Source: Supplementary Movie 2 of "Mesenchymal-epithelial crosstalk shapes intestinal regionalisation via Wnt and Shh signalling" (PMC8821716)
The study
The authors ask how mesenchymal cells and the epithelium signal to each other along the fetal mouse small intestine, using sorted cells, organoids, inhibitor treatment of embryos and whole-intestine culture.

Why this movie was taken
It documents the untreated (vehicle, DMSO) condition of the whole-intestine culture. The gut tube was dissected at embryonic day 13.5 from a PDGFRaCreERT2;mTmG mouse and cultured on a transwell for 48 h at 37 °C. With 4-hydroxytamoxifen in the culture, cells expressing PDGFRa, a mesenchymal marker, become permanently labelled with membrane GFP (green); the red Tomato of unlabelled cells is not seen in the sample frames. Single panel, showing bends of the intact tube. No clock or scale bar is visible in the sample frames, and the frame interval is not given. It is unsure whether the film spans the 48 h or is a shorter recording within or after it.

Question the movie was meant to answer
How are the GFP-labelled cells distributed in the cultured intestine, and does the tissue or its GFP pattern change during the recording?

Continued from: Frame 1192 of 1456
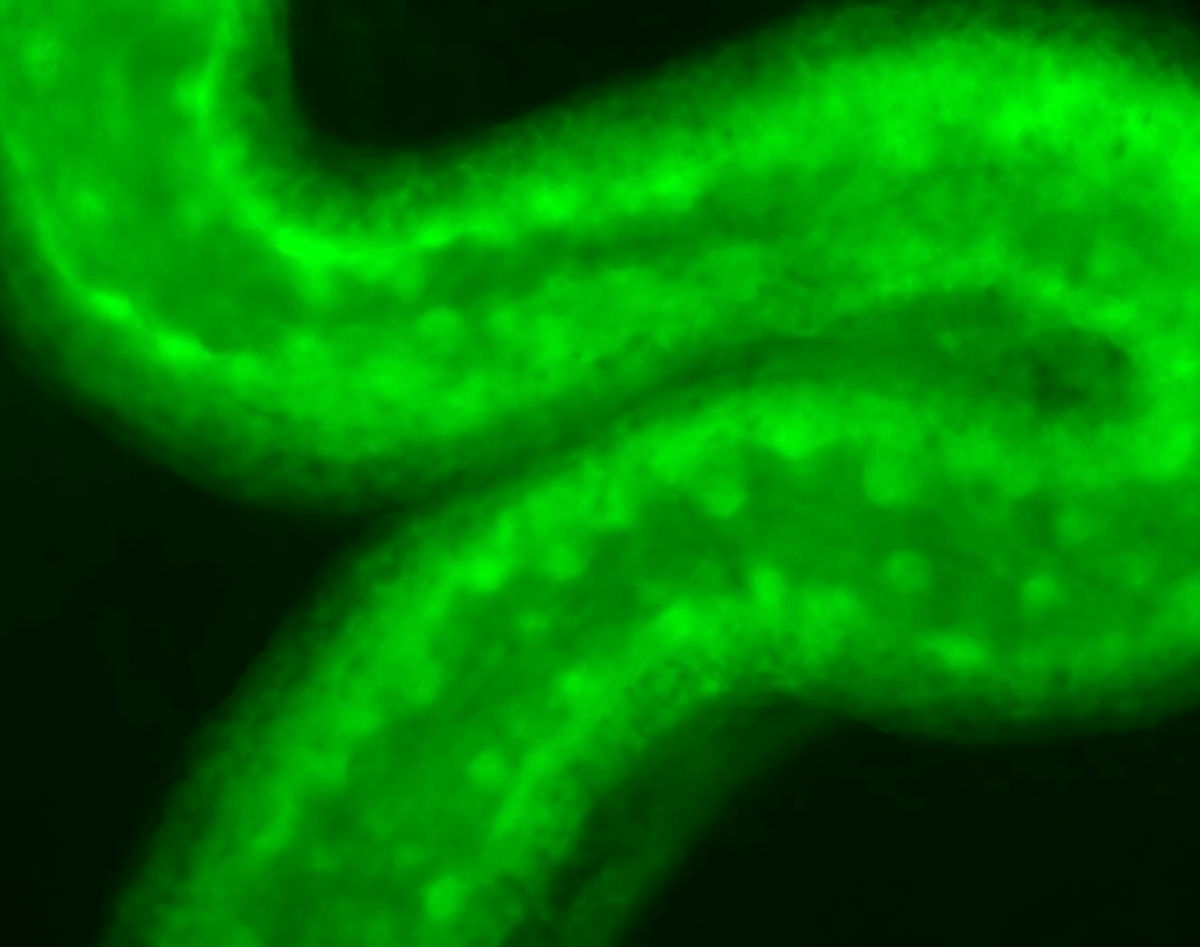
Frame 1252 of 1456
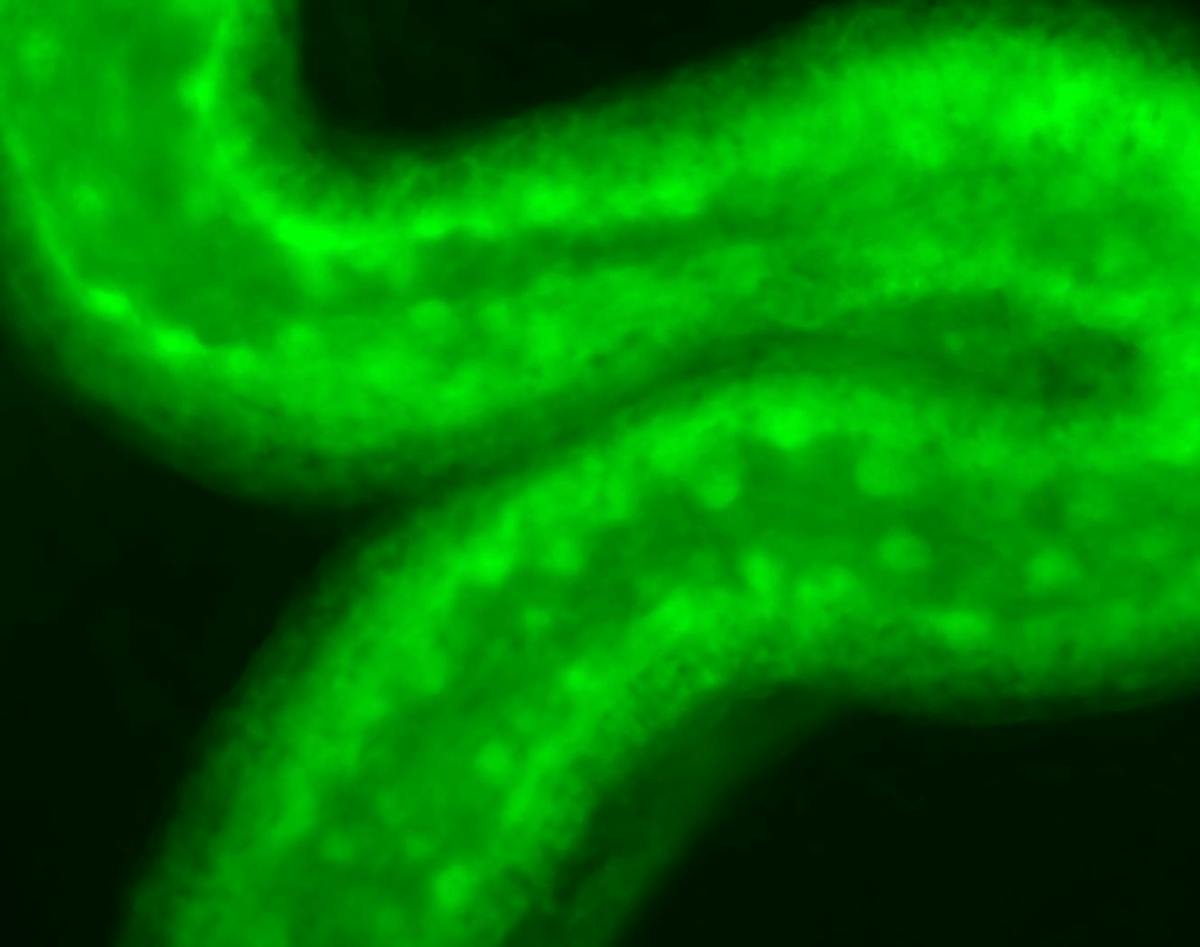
Two regions contract together: the lower limb's hairpin side and the upper limb between its bend and the hairpin. In the lower limb, after a still start, clusters near the free wall move steadily inward with the tube edge. The cleft-side wall shifts a smaller distance the same way, so the core narrows by about 10% while the segment also bows toward the cleft. The cluster nearest the turn moves toward it as its neighbour edges back toward the bend, opening the spacing between them. Narrowing with lengthening fits circular muscle shortening, with uneven tone or passive bending adding the sideways swing. In the upper limb, the free wall presses inward and the same pairing appears.

Beyond the lower limb's bend, the farther clusters slide toward it and their spacing closes, but the tube hardly changes width, so that segment is probably being compressed passively.

At the upper limb's bend, the inner-curve band eases back toward the inner curve much more than the outer one moves, so the bend is still relaxing and widening.

Faint spots beyond the bend sharpen while one near the turn softens, probably through depth. Cluster order persists, without clear new labelling.

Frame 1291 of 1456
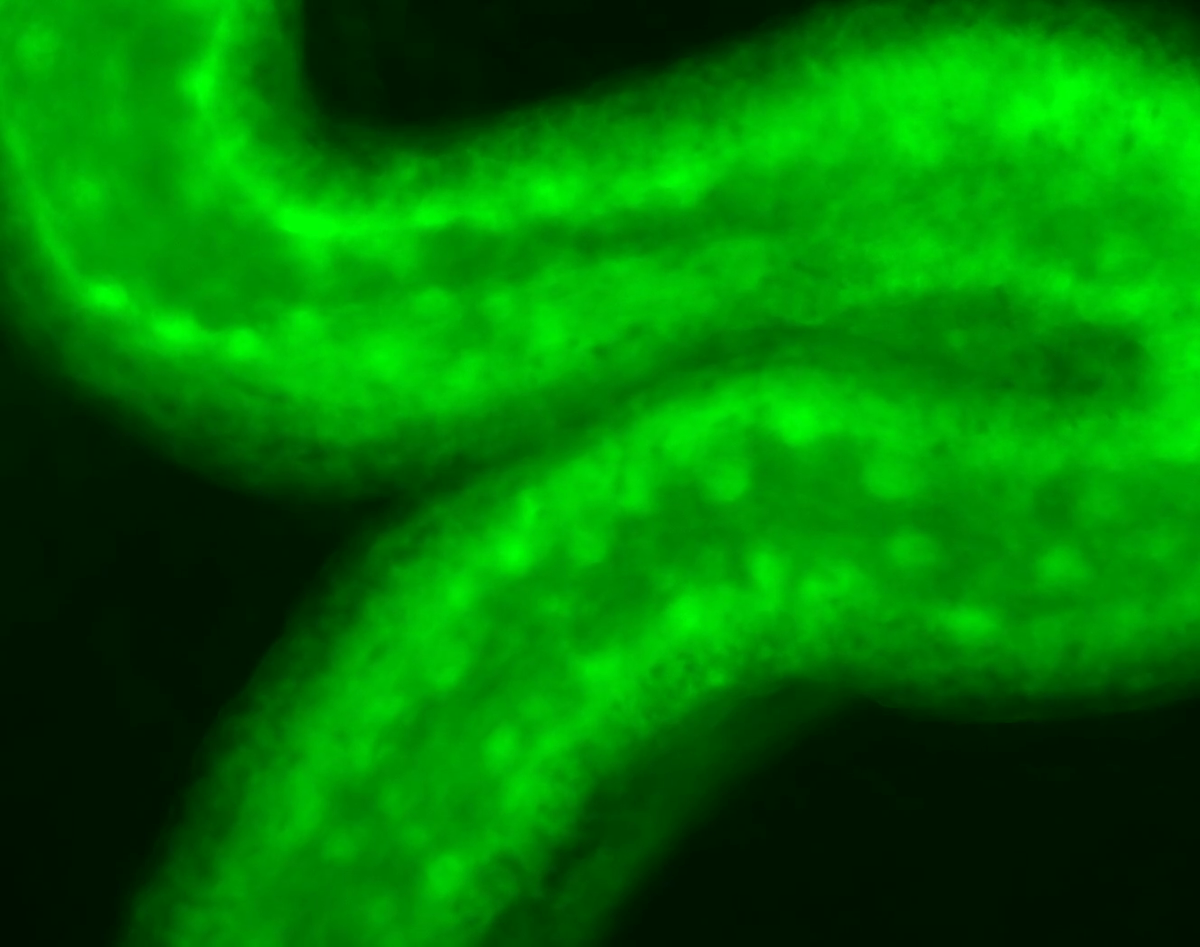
The lower limb's circular muscle is probably contracting again far beyond the bend, where the tube narrows by about 13%. Clusters just past the bend on the outer-curve side slide steadily toward the hairpin, while those farther along follow by less, so the wall between them lengthens. The farther inner-curve wall presses inward as the opposite border nearly holds, so some bending or rotation accompanies the squeeze.

On the hairpin side, the earlier contraction is still held. It is tightest next to the turn at the start and nearer the bend about 30 frames later, so it spreads slowly away from the turn. Its clusters move slightly toward the turn nearly as a unit, less than those behind them, so the bend between the two contracting regions shortens and widens, taking up the displacement.

The upper limb's bend swings back toward its inner curve and narrows slightly, its opposite band moving a little farther than the inner-curve band, so modest tone may add to recoil. The stretch nearer the hairpin is at its tightest early in the interval. Some clusters soften, probably through depth, but their order persists without clear new labelling.

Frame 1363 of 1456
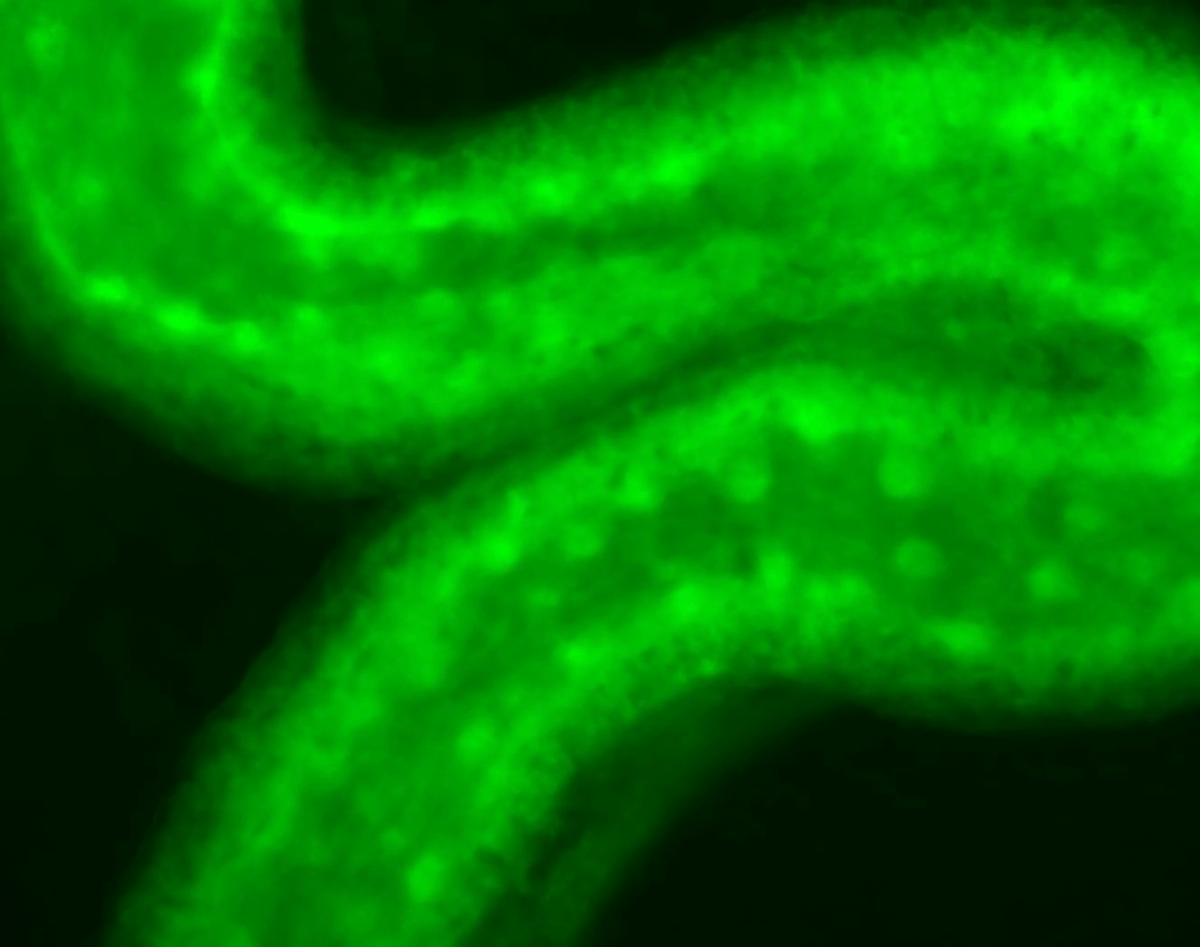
A strong contraction runs up the lower limb toward the bend. The far segment is tightest about midway through the interval, with one of the strongest squeezes of the film so far, and the wall just beyond the bend follows some 20 to 40 frames later. The inner-curve wall does most of the closing while the far segment also swings toward the outer curve, so bending accompanies the squeeze but does not replace it. Clusters on the bend's hairpin side first continue toward the turn and stall; those just past the bend then slide the opposite way, mainly in the last half, so the wall between them lengthens. Circular muscle contraction conducted toward the hairpin fits this order.

On the hairpin side, free-wall clusters and the tube edge ease outward, the core widens by about 9%, and clusters from the two ends come closer together. Relaxation, perhaps with filling by displaced fluid, fits that pairing.

The upper limb's bend contracts mildly, its outer-curve band edging inward as the inner one holds, then begins to release. A faint cluster near the turn sharpens, probably through depth; cluster order persists without clear new labelling.

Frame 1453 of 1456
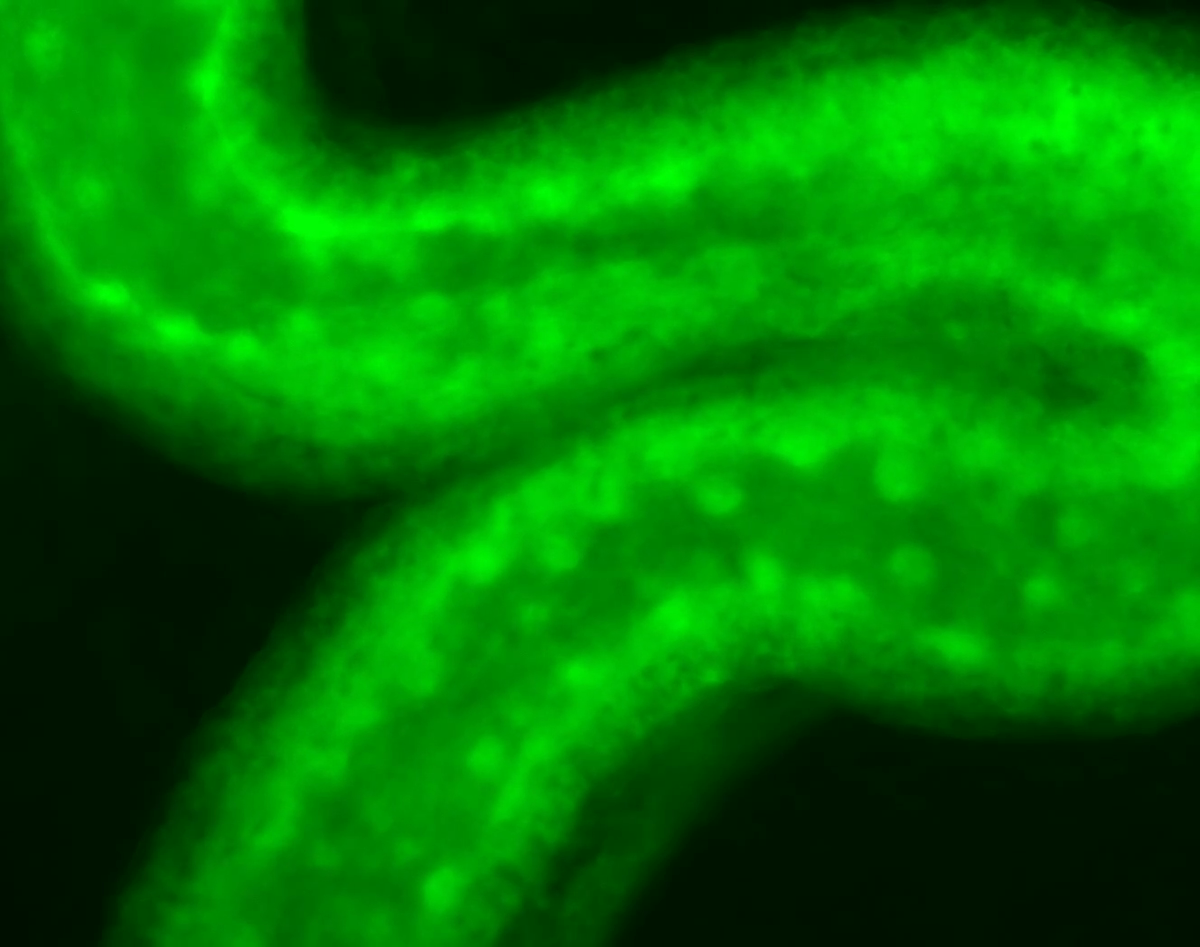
The contraction has travelled up the lower limb onto the bend. The far segment and then the wall just beyond the bend relax and widen, while the bend closes, tightest just before the end. Clusters on the cleft-side wall press into the core with the tube edge while those opposite hold nearly level, so the core narrows; the one-sidedness suggests added bending. Clusters at and just beyond the bend slide steadily away from the hairpin as the relaxing far segment shortens, opening a gap behind them. Narrowing with lengthening again fits circular muscle tone.

Hairpin-side clusters shift slightly toward the free wall, probably passively. The upper limb's outer-curve band returns outward, releasing its mild contraction, while the stretch next to the hairpin tightens and eases.

The labelled mesenchyme still sheathes the core, with its clusters in order and no clear new labelling. The vehicle-treated gut has thus shown repeated contractions that travel along its wall in either direction, while its mesenchymal pattern stays stable. No villus growth is evident. Lumen contents are not visible, so whether these waves propel anything is unknown.

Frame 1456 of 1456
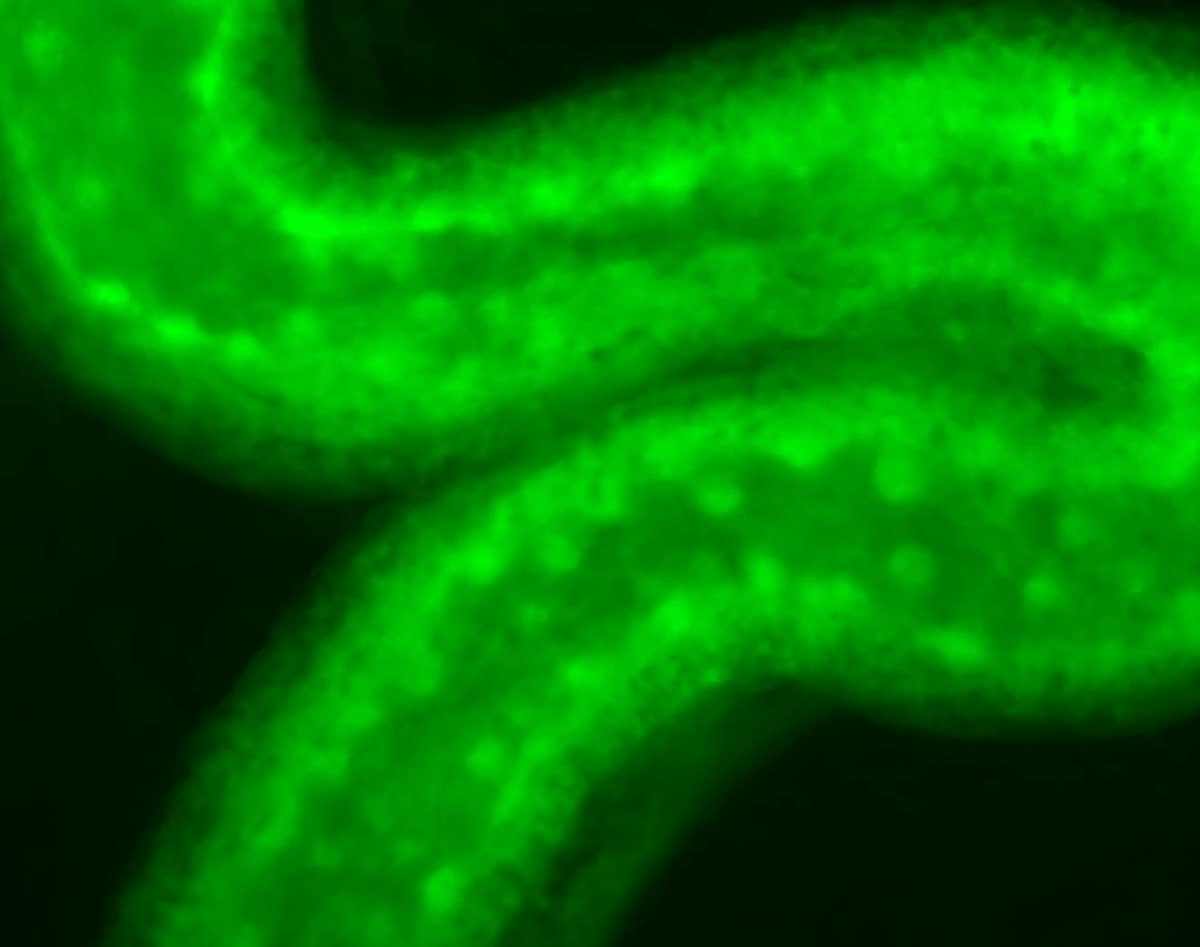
The gut did not visibly change over these last three frames. The subepithelial clusters, the labelled bands and the tube borders hold their places in both limbs, including the lower limb's bend, where the cleft-side wall had just been pressing inward.

This stillness says little about whether the muscle there is holding its tone or has paused, because the earlier deformations took tens of frames to build and three frames are too few to show one. It does confirm that the wall moves slowly relative to the frame interval, with no fast twitch here. The film therefore ends with the bend still drawn in, so release of this last probable contraction is not seen. The PDGFRa-lineage mesenchyme keeps its cluster pattern and labelling to the end.

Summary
In the fetal gut, PDGFRa-lineage mesenchyme wraps the epithelium and gathers beneath it into clusters that, in other mouse studies, mark future villus sites. At frame 1, labelled cells already sheathe a dimmer core, with discrete spots and scalloped bulges in the lower limb, probably such clusters.

The wall then contracts again and again. Each segment narrows by about 8–17% and lengthens at the same time, as circular muscle would make it do, and contracts four or five times in the film, at irregular intervals of roughly 200–450 frames. Many contractions travel. In the lower limb they run away from the hairpin at frames 55–136 and 577–649, and toward it at 946–1009 and 1324–1440. In the upper limb they run from the hairpin toward the bend at 442–568 and 847–910. Others, such as the hairpin side at 784 and the upper bend at 829, tighten almost at once. Some movements are passive swings or bending. Waves in both directions are known from cultured mouse gut [PMC11458798].

Cluster order persists. With no clock, these times are frame numbers only.

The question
The movie answers this partly. Frame 1 shows distribution best: GFP-labelled mesenchyme forms broad bands around a dimmer core, with discrete clusters clearest in the lower limb. Frames 403, 916, 1192 and 1456 show the same arrangement. The tissue moves through recurrent, often travelling contractions, but the GFP pattern shows no clear new labelling, loss, cluster splitting or villus growth; the contrast of twelve followed spots and bulges stays steady from start to end. Cluster formation must therefore have happened before filming. Spots that sharpen or soften probably change depth, though subtle reorganisation cannot be excluded.

The contraction rhythm hints at the duration. Muscle calcium waves in midgut of this age occur about 3–8 times a minute [PMC11458798], so four or five contractions would probably span around half a minute to a minute and a half, not 48 h. Stability here therefore says little about 48 h, and permanent labelling does not reveal current PDGFRa expression. Lumen contents are not visible, so propulsion is not shown.

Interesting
1. Contractions travel along the wall in either direction and the two limbs keep separate timing (frames 55–136, 442–568, 946–1009, 1324–1440). Spontaneous myogenic waves starting at several sites could explain this, since mouse gut motility before about E18.5 is reported to be independent of neurons [PMC11363105]. I am confident of the travel, moderately of the muscle cause. Calcium imaging, with nifedipine to block calcium entry and tetrodotoxin to test for neural drive, would help.

2. Clusters look rounder and more discrete in the lower limb than along much of the upper, where labelling is more sheet-like (frames 1, 916, 1456). Villus patterning advances from proximal to distal in mouse, so the limbs may differ in maturity, but focal depth could also explain it. Confidence is low. Optical sectioning with PDGFRa staining along a mapped axis would test this.

3. Clusters keep their order through repeated strain, yet those at and beyond the lower bend end displaced from frame 1, away from the hairpin. The film stops while that bend is contracted, which probably explains about half of the offset; averaged over the early and late thirds, the rest remains as a slow shift. Anchoring of clusters to epithelium or matrix while the limb slowly settles is a guess. Three-dimensional tracking after muscle relaxation would separate these.

